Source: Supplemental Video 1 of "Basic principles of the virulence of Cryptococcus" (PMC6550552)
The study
The author reviews how the encapsulated yeast Cryptococcus neoformans causes disease, including its adaptation to the host, its virulence factors, and its interaction with phagocytic cells such as macrophages, which can take the yeast up.

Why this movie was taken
It illustrates the section on the interaction between C. neoformans and macrophages. It is a single-panel time-lapse of live cells in culture, a grey transmitted-light image with a green overlay, with black bars at both sides. The file's caption gives no details: the yeast strain, the macrophage type, any opsonin or treatment, the frame interval, the total duration and the scale are not stated, and no clock or scale bar is visible in the two frames seen. The green signal is not explained either; it probably marks the yeast cells (a fluorescent protein or dye), but this is unsure. About 319 of the 997 frames are distinct, so many are repeats.

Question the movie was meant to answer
What happens over time to the yeast cells associated with a macrophage, and do all of them behave alike?

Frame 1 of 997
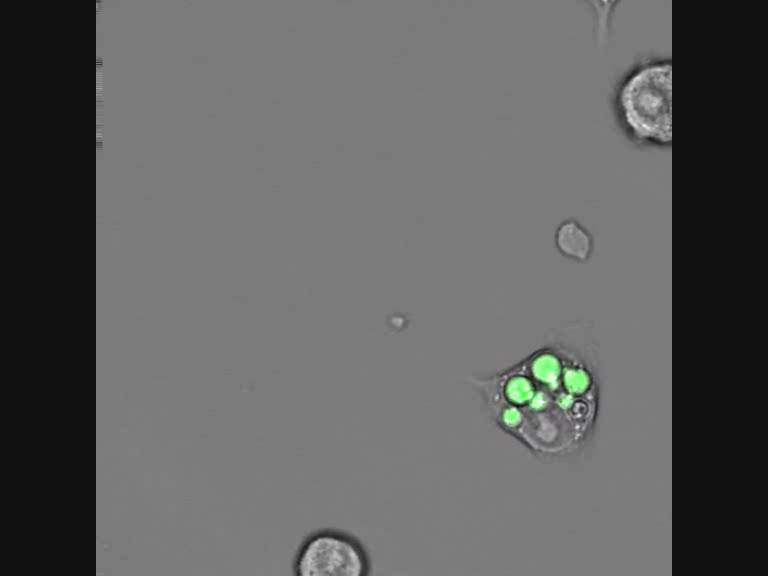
A macrophage has already taken up several cryptococci and now carries them crowded beside its nucleus, the pale oval with a prominent nucleolus. Normally a macrophage encloses a yeast in a phagosome, which then fuses with lysosomes to acidify and digest it. From other work, *C. neoformans* often survives there: its polysaccharide capsule, melanin and phagosome damage blunt killing, and it can bud inside the host, lyse it, or leave it alive by non-lytic exocytosis (vomocytosis).

Here about half a dozen yeasts carry the fluorescent signal, probably a reporter or dye in the fungus. They differ in size, and small bright bodies lie against larger ones; these could be buds, which would mean the fungus is already growing, but a single frame cannot separate buds from small neighbouring cells. One round compartment near the nucleus lacks signal and holds a curled, dark remnant, possibly a dead or digested yeast, or simply a vacuole.

The macrophage looks viable, since it is spread, with thin membrane veils at its edge and an intact outline. Two rounder nearby cells, probably also macrophages, show no labelled yeast. The movie can now test whether these yeasts multiply, die, or escape, and whether they share one fate.

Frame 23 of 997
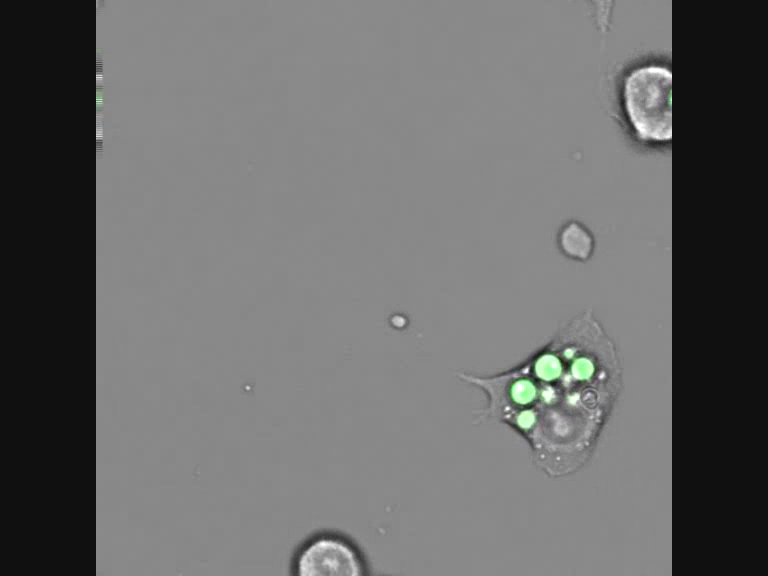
The infected macrophage is spreading and remains motile despite its yeast load. It pushes a broad, thin lamella out on the side facing the small unlabelled body and another beyond its nucleus, while a forked process on the opposite side stays attached. This is probably actin-driven protrusion, and it argues against imminent lysis.

The four rounder yeasts keep their signal and arrangement without obvious enlargement, and none has left the host. The small bodies near the nucleus look ragged and patchy, so my earlier suggestion of buds fits them less well; they may be damaged or partly digested fungi. A small signal-positive body becomes distinct between two large yeasts, near the base of the new lamella. It could be a bud, but a small cell or fragment shifting into view is equally possible. The unlabelled compartment persists.

The neighbouring cell cut off by the field edge now shows a trace of signal, so it may carry yeast too, contrary to my first impression.

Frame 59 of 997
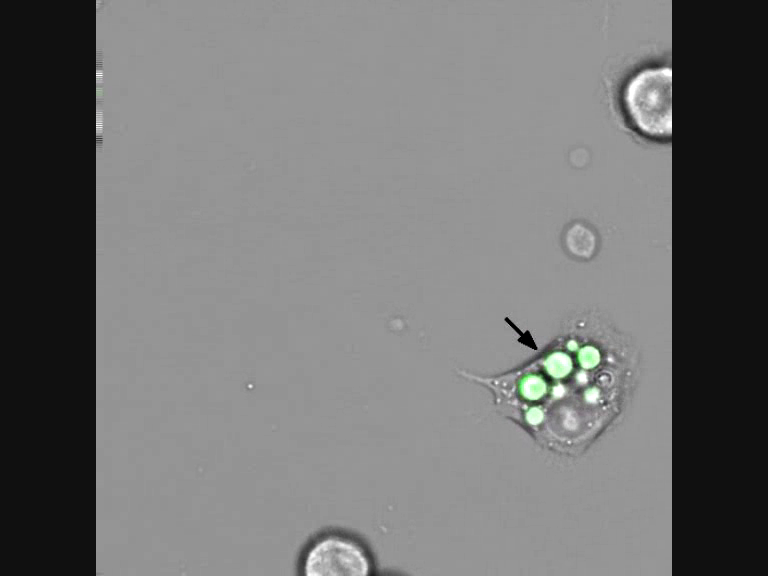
The macrophage is still holding all its yeasts while it remodels its edge. It keeps the broad lamella facing the small unlabelled body, but the one beyond the nucleus has drawn back and the forked process has narrowed, as expected of local actin protrusion and retraction in a living host. Refractile vesicles stand out more around the yeasts and in the lamella, perhaps endosomes or lysosomes.

The four larger yeasts keep their signal and show no clear growth. The small body between two of them persists at about the same size, so it is a stable object, but not evidently an enlarging bud. The bodies near the nucleus now look rounder and smoother as focus shifts, which weakens my idea that they are partly digested. The signal-free compartment is unchanged.

The added arrow singles out a large yeast lying close to the host's concave margin, perhaps anticipating its exit, but it is still inside. The trace of signal in the edge neighbour is no longer visible, so its infection remains unconfirmed.

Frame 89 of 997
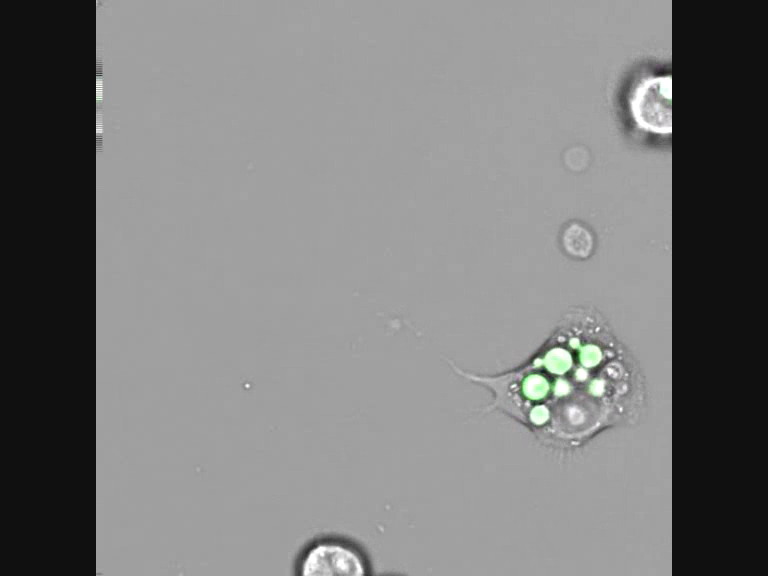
The arrowed yeast is probably budding inside the living macrophage. A small signal-positive body appears at its margin, on the side the arrow marked, and stays attached through the rest of the interval, growing little after it emerges. This suggests the fungus can divide in its phagosome. A small neighbour rolling into view is less likely, because the body persists at one site on the mother. I guessed the arrow anticipated exit; it more likely marked this bud site.

The yeasts do not all behave alike: the other large ones show no clear new bud, and the older small body between two of them remains about the same size.

The host stays intact and spread, with its forked process reaching further outward. More vesicles and vacuoles gather in the lamella and beside the signal-free compartment, perhaps from endolysosomal swelling or fluid uptake. The neighbour at the field edge repeatedly shows a distinct signal-positive body, so it probably carries yeast too.

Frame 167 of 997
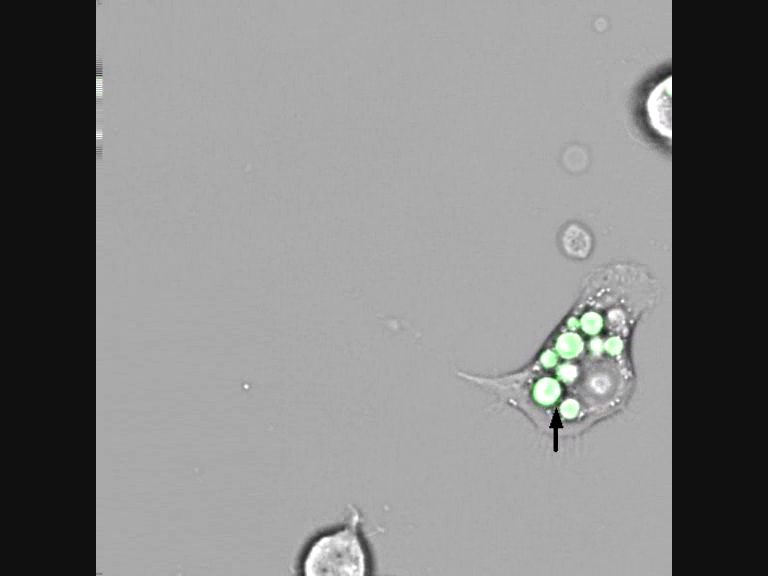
The yeast that began budding is still growing inside the living macrophage. Its bud enlarges gradually, to roughly twice its earlier width, while the mother stays about the same size and the two remain joined at a narrow neck. This is what polarised secretion and wall synthesis at a bud would produce. It makes a cell merely rolling into view much less likely, and suggests that the phagosome is not stopping this yeast's growth.

Growth is uneven. The older small body now shows a narrow neck to the large yeast nearest the lamella, so it is probably a bud too, but it enlarges little, if at all, as if stalled. The signal-free compartment still holds its remnant without reviving. A new arrow points to the lower margin of another large yeast, beside a smaller one. It may anticipate a further bud, but none is distinguishable there yet.

The host polarises, lengthening its lamella toward the unlabelled body while its flank beyond the nucleus draws in. Nucleus and yeasts shift in the same direction, so the macrophage can still reorganise its cytoskeleton around the load. No yeast has escaped.

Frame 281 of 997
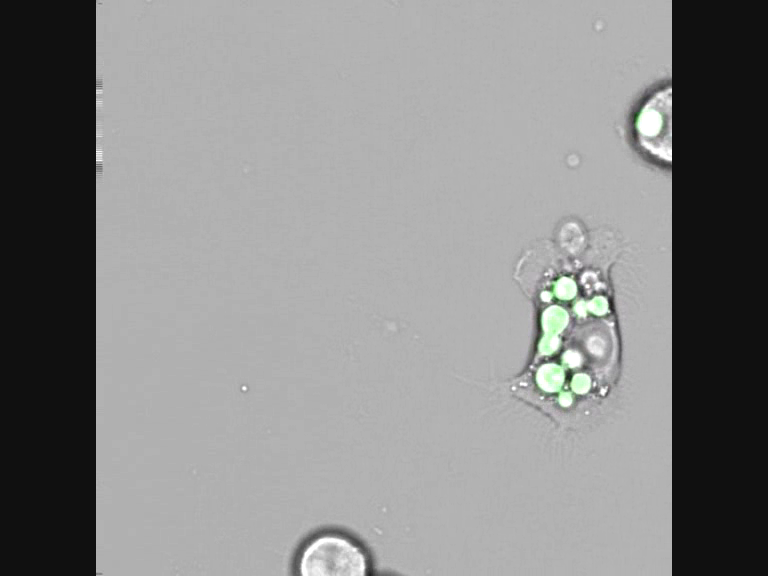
A second yeast is now budding inside the same living macrophage. At the margin marked by the last arrow, a small signal-positive body emerges between the large yeast and its smaller neighbour, then enlarges steadily to about half its mother's width while staying in contact. This supports my guess that the arrow anticipated a bud. The probable stalled bud on the front yeast hardly enlarges, and the signal-free compartment shows no regrowth.

The first bud reaches roughly two-thirds of its mother's width, but this pair changes shape. The mother loses its round outline and becomes pear-shaped, and the narrow neck gives way to a broad junction. A rigid fungal wall normally holds such cells round, so the wall may be weakening or being remodelled there, though crowding against the host's edge or overlap with the small yeast alongside could also contribute. Both keep their signal.

The host migrates toward the unlabelled body: its nucleus and yeasts advance, the forked process thins to trailing fibres, and the lamella reaches the body and spreads along both sides. It may be trying to engulf it, but uptake is not visible.

The neighbour at the field edge now clearly carries a large labelled yeast, with no obvious bud. No yeast has left the main host.

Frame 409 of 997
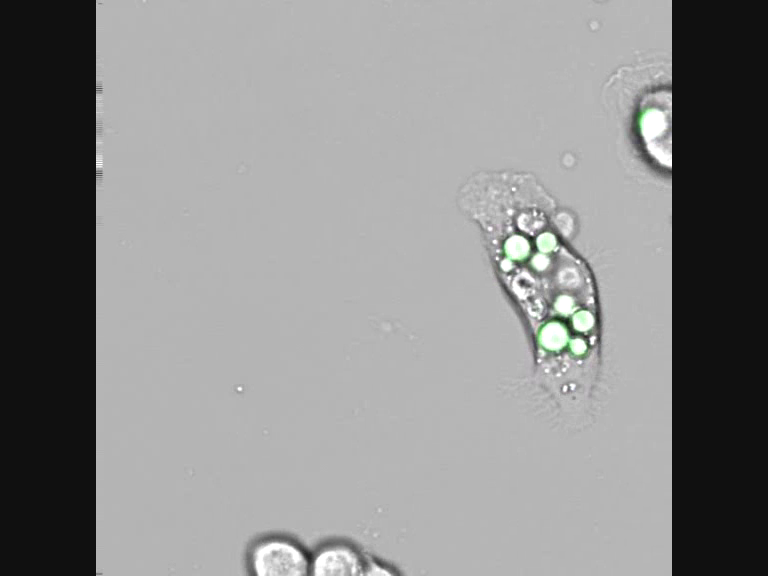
A budding yeast dies inside the macrophage, probably killed by it. The newly arrowed pear-shaped yeast and its attached bud, the first mother and bud, keep an even signal until, between one image and the next, the interior of both turns patchy and dark-cored. Their signal then drains away in step over about 20 frames, to near background. They leave two granular, refractile remnants whose outlines stay near their former size, so the contents condense more than the cells shrink. Neighbouring yeasts stay bright, so bleaching is unlikely. Probably their membranes failed, letting the fluorophore leak, be digested or be quenched by acid. The shared timing fits continuous cytoplasm between mother and bud, or one hostile phagosome. The earlier pear shape may have been the first sign of a failing wall.

My view that the phagosome was not stopping this yeast's growth therefore held only temporarily. The remnants also strengthen the idea that the signal-free compartment holds an earlier dead yeast. Meanwhile, the second bud persists, slightly larger and joined to its mother by a neck, so fates diverge within one host.

The macrophage stays intact and elongates, its lamella advancing past the unlabelled body, which remains at its flank without visible uptake. The infected neighbour spreads a thin veil, its yeast still bright.

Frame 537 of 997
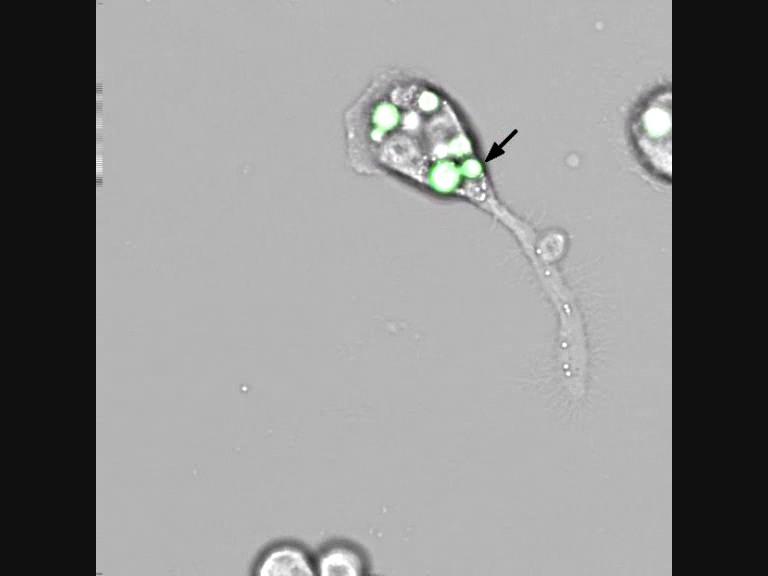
The macrophage now crawls away with its yeasts and fails to let go at the rear. It advances about seven diameters of its largest yeast. The body rounds up behind a broad leading lamella, while the back is drawn into a long, thin tail with fine retraction fibres, probably because rear adhesions persist as actomyosin pulls the body forward. Nucleus and yeasts travel together, so the infected host still moves effectively and could carry live fungus elsewhere. The unlabelled body is left beside the tail, so the suspected engulfment did not happen.

No yeast has escaped. The largest yeast and the second bud stay bright and joined by a narrow neck, and the bud widens modestly, to somewhat under two-thirds of its mother. The new arrow points to this daughter, perhaps ahead of its own budding or another death, but no distinct change is visible there yet. Two other small yeasts look paler, though the thickening host may have put them out of focus. The dead remnants lose their dark edges, consistent with digestion or the same focus shift, and do not recover signal. A loose cell with a smaller sphere attached drifts past the tail, but it lacks fungal signal, so it is not one of the labelled yeasts escaping. The neighbour's yeast stays bright as its host repeatedly extends and withdraws its veil.

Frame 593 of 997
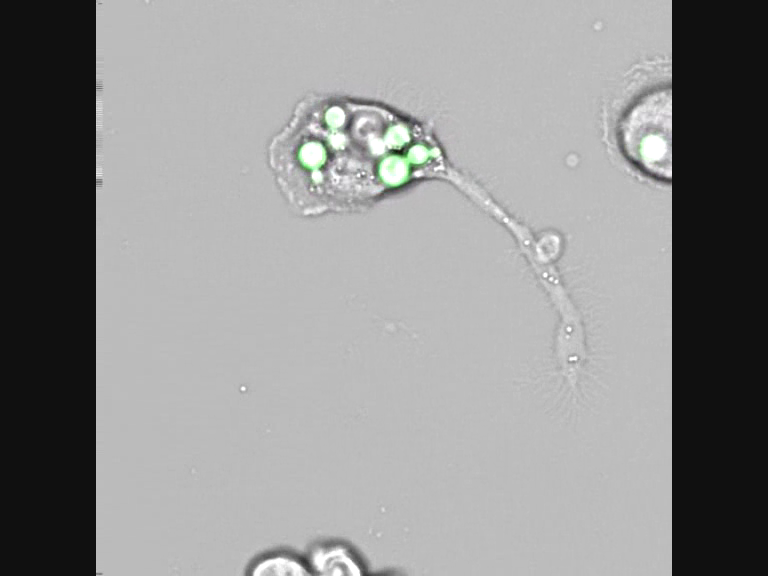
A third bud now grows inside the moving macrophage, and its mother is the second bud. That daughter, still joined to the largest yeast and marked by the last arrow, grows a small signal-positive bud on its tail-facing side. The bud starts as a faint point midway through the interval, then becomes a distinct knob still attached to its mother. The arrow therefore marked a bud site, not a coming death. A yeast born in this host has itself begun to bud, so a second generation is growing here while the first mother and bud lie dead in the same cell.

The two small yeasts that looked paler show clearer signal again as the host flattens, so their dimming was probably a focus effect. The granular remains of the dead pair stay without signal, and no yeast has escaped.

The macrophage keeps crawling and widens its lamella again. Its still-anchored tail stretches thinner, and refractile vesicles change position along it, probably by cytoskeletal transport. Fungal growth and host movement thus continue together. The neighbour also re-extends its veil while its yeast stays bright.

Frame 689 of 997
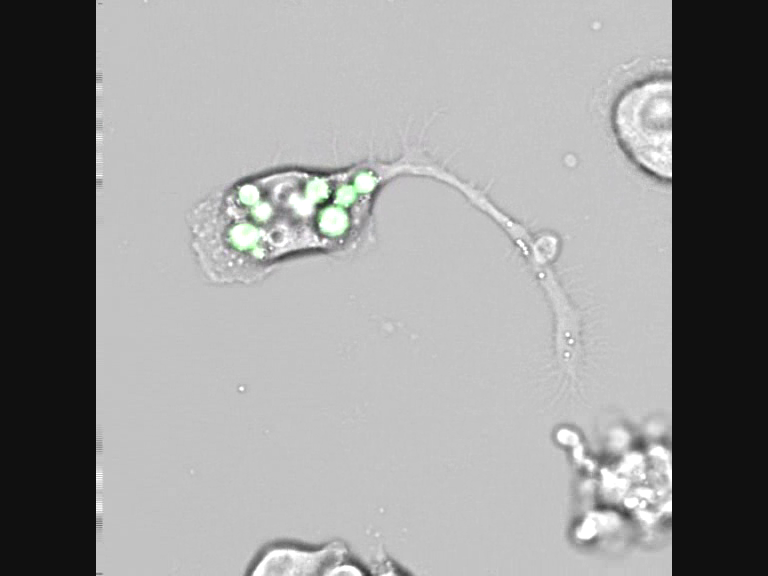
The third bud grows fast inside the living macrophage and overtakes its own mother. It enlarges steadily through the first half of the interval, doubling in width to match its mother, then slows and ends slightly wider, still in contact. Largest yeast, daughter and granddaughter now form a chain at the base of the tail. This suggests the phagosome permits nearly complete division, though separation cannot be seen. Growth remains uneven: the probable stalled bud on the large yeast nearest the leading lamella hardly enlarges, and the remains of the dead pair persist as a granular patch with a dark core and no signal.

The host keeps crawling with all its yeasts. It briefly extends a second lamella from its flank, then draws it back, while branched retraction fibres mark rear adhesions left where its body passed. The anchored tail lengthens without breaking.

The neighbour's yeast passes beyond the field edge while still bright, so its disappearance is not killing. A blebbed, granular cell or clump appears abruptly nearby, probably a dying cell drifting in.

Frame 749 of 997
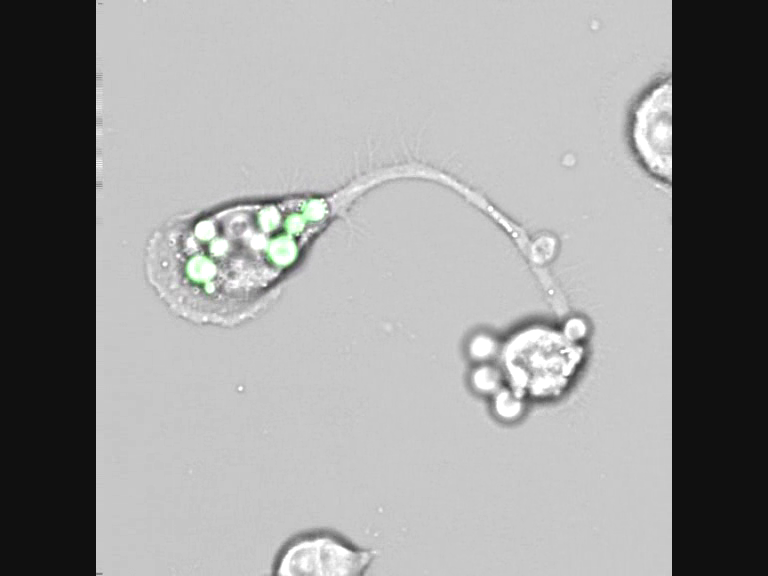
The macrophage keeps hauling its live yeasts away from its anchored tail. Its flank briefly pushes out a second veil again, then draws it in, and the leading edge broadens into a single fan. The rear of the body tapers, so protrusion is probably now focused at the front while actomyosin pulls the back inward.

The chain of the largest yeast, its daughter and the third bud is carried into that taper. All three stay bright and touching, with no clear further growth, so separation remains unproven. The probable stalled bud on the front yeast is still small, the granular patch left by the dead pair carries no signal, and no new bud, death or escape is visible.

The blebbed cell abruptly reaches the tail tip and stays there, consistent with a loose cell drifting in and settling. Its irregular blebs become a few large, smooth spheres, which supports a dying cell, probably apoptotic. They lack fungal signal, so they are not evidence of released labelled yeast.

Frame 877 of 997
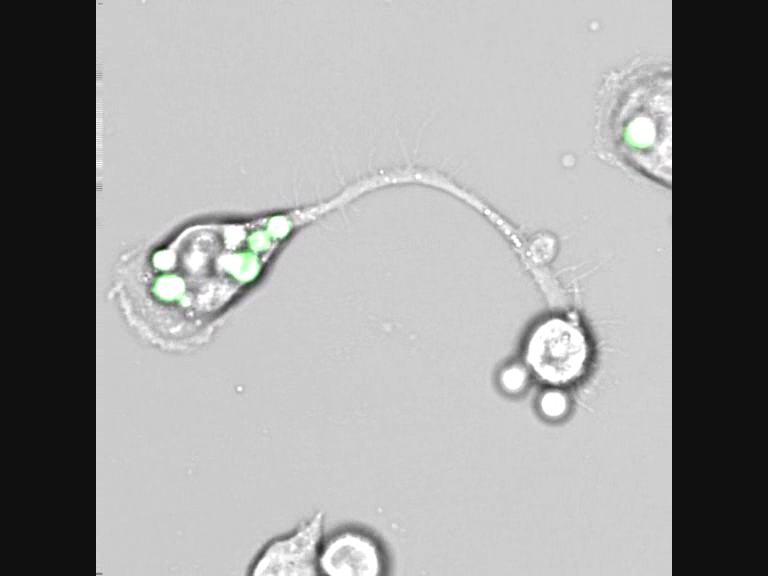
The infected macrophage keeps its live yeasts but crawls much more slowly, advancing little more than one diameter of its largest yeast, and fungal growth inside it appears to have paused. The chain of three stays bright and in contact in the tapering rear. The small body on the front yeast turns slightly against it but does not clearly enlarge. Some smaller yeasts look less labelled and more refractile as the host thickens. Similar dimming reversed earlier, their refractility can swamp the signal, and no dark-cored granular remnants form, so this does not establish new killing. The remains of the dead pair stay without signal, and no yeast escapes.

The host's front lamella folds and spreads repeatedly while the body gains little ground and the tail stays anchored, so protrusion continues without rear release. Tail vesicles keep shifting, suggesting that transport persists there.

The neighbour at the field edge re-spreads its veil and brings back one bright yeast with no obvious bud, which supports that its yeast had left view rather than been killed.

The blebbed cell rounds into a compact body as its attached spheres become fewer, by detachment or resorption. This fits continued dying, though unlabelled yeasts among the spheres cannot be excluded.

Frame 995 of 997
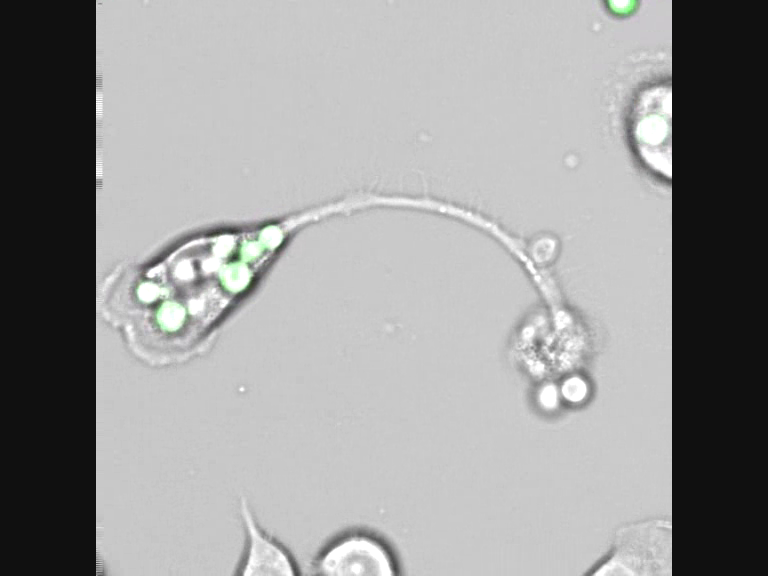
The dying cell at the tail tip appears to lyse, while the infected macrophage beside it stays alive. Midway through the interval, it abruptly loses its bright, rounded refractility and becomes a flatter, granular remnant. This fits membrane rupture, with cytoplasm leaking out, probably secondary necrosis after apoptosis. Its attached spheres shift but stay refractile and release no labelled yeast.

The macrophage barely advances but keeps remodelling its front lamella, and its tail thins and straightens under tension without breaking. The chain of three yeasts remains bright and in contact, with no clear further growth. At least one smaller yeast that looked dim shows signal again, so that dimming was not killing. The front yeast's small body is hard to follow as the yeasts rearrange. Within this one host, then, two yeasts budded, a daughter budded in turn, one mother and bud apparently died, and others persisted, with no escape seen.

The neighbour keeps its bright yeast. A smaller refractile body shows beside it, but without detectable fungal signal, so it cannot be called a bud. Another labelled yeast enters at the field edge at the end; its origin is unknown, so it cannot be called an escape.

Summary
*C. neoformans* lives inside a macrophage as separate yeasts, probably each in a phagosome, where fungal budding competes with host killing. No frame interval is given, so times are frame numbers. At frame 1 the macrophage already holds about half a dozen labelled yeasts and one unlabelled compartment, possibly an earlier dead yeast. One yeast starts a bud by frame 89, which doubles in width by 167. The largest yeast then grows a second bud by 281, while the first mother turns pear-shaped against her bud. Between frames 363 and 365 this first pair abruptly turns patchy and dark-cored, and both lose their signal by about 383, so the host probably killed them. The second bud survives and itself buds by 593; its bud matches it by about 640, ends slightly wider, and then shows no clear further growth. Meanwhile the macrophage polarises and, after 409, crawls away on a broad lamella, carrying live-looking yeasts while its rear stays anchored by a lengthening tail; its advance slows strongly after 749. It remains intact at 995, with no yeast seen to escape.

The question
The yeasts do not all behave alike, even within one macrophage. Three buds emerged at different times (59–89, 167–281, 537–593), the third from the second, so one lineage reached a second generation. One mother and bud apparently died (363–383), one small probable bud on another yeast stayed stalled, and other yeasts kept their signal without budding to 995. Neither lysis of this host nor yeast exit was seen. The movie answers clearly that fates differ, but only partly what those fates are. Death is inferred from signal loss with disrupted contents, bud separation was not resolved, and yeasts shifting in depth made some hard to follow. It also cannot say why fates differ, or how common each is, from one well-followed host.

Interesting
1. The mother and bud break down together within one image and lose signal in step (363–383), after the mother had become pear-shaped (about 200–363). They may still have shared cytoplasm, or one phagosome may have turned lethal to both; the shape change may have been an early wall failure. The timing is clear; the cause is a guess. Imaging a viability dye, a phagosomal pH probe, a wall stain and a septum marker together would separate these.

2. The second bud starts its own bud while still in contact with its mother, and that bud catches up with it, but the chain then shows no clear growth to 995. The phagosome may have become restrictive, through nutrient limitation or acid, or the cycle may simply be slow. I am moderately sure of the pause. A fungal cell-cycle reporter, with nutrients or phagosomal pH altered, would test it.

3. The macrophage advances while its rear stays attached and its tail lengthens, then nearly stalls (409–995). The yeast load might impair rear release, or this may be normal for these cells. The tail and the slowing are certain; a link to infection is speculative. Comparing tail length and adhesion turnover in uninfected, bead-loaded and infected macrophages would test it.

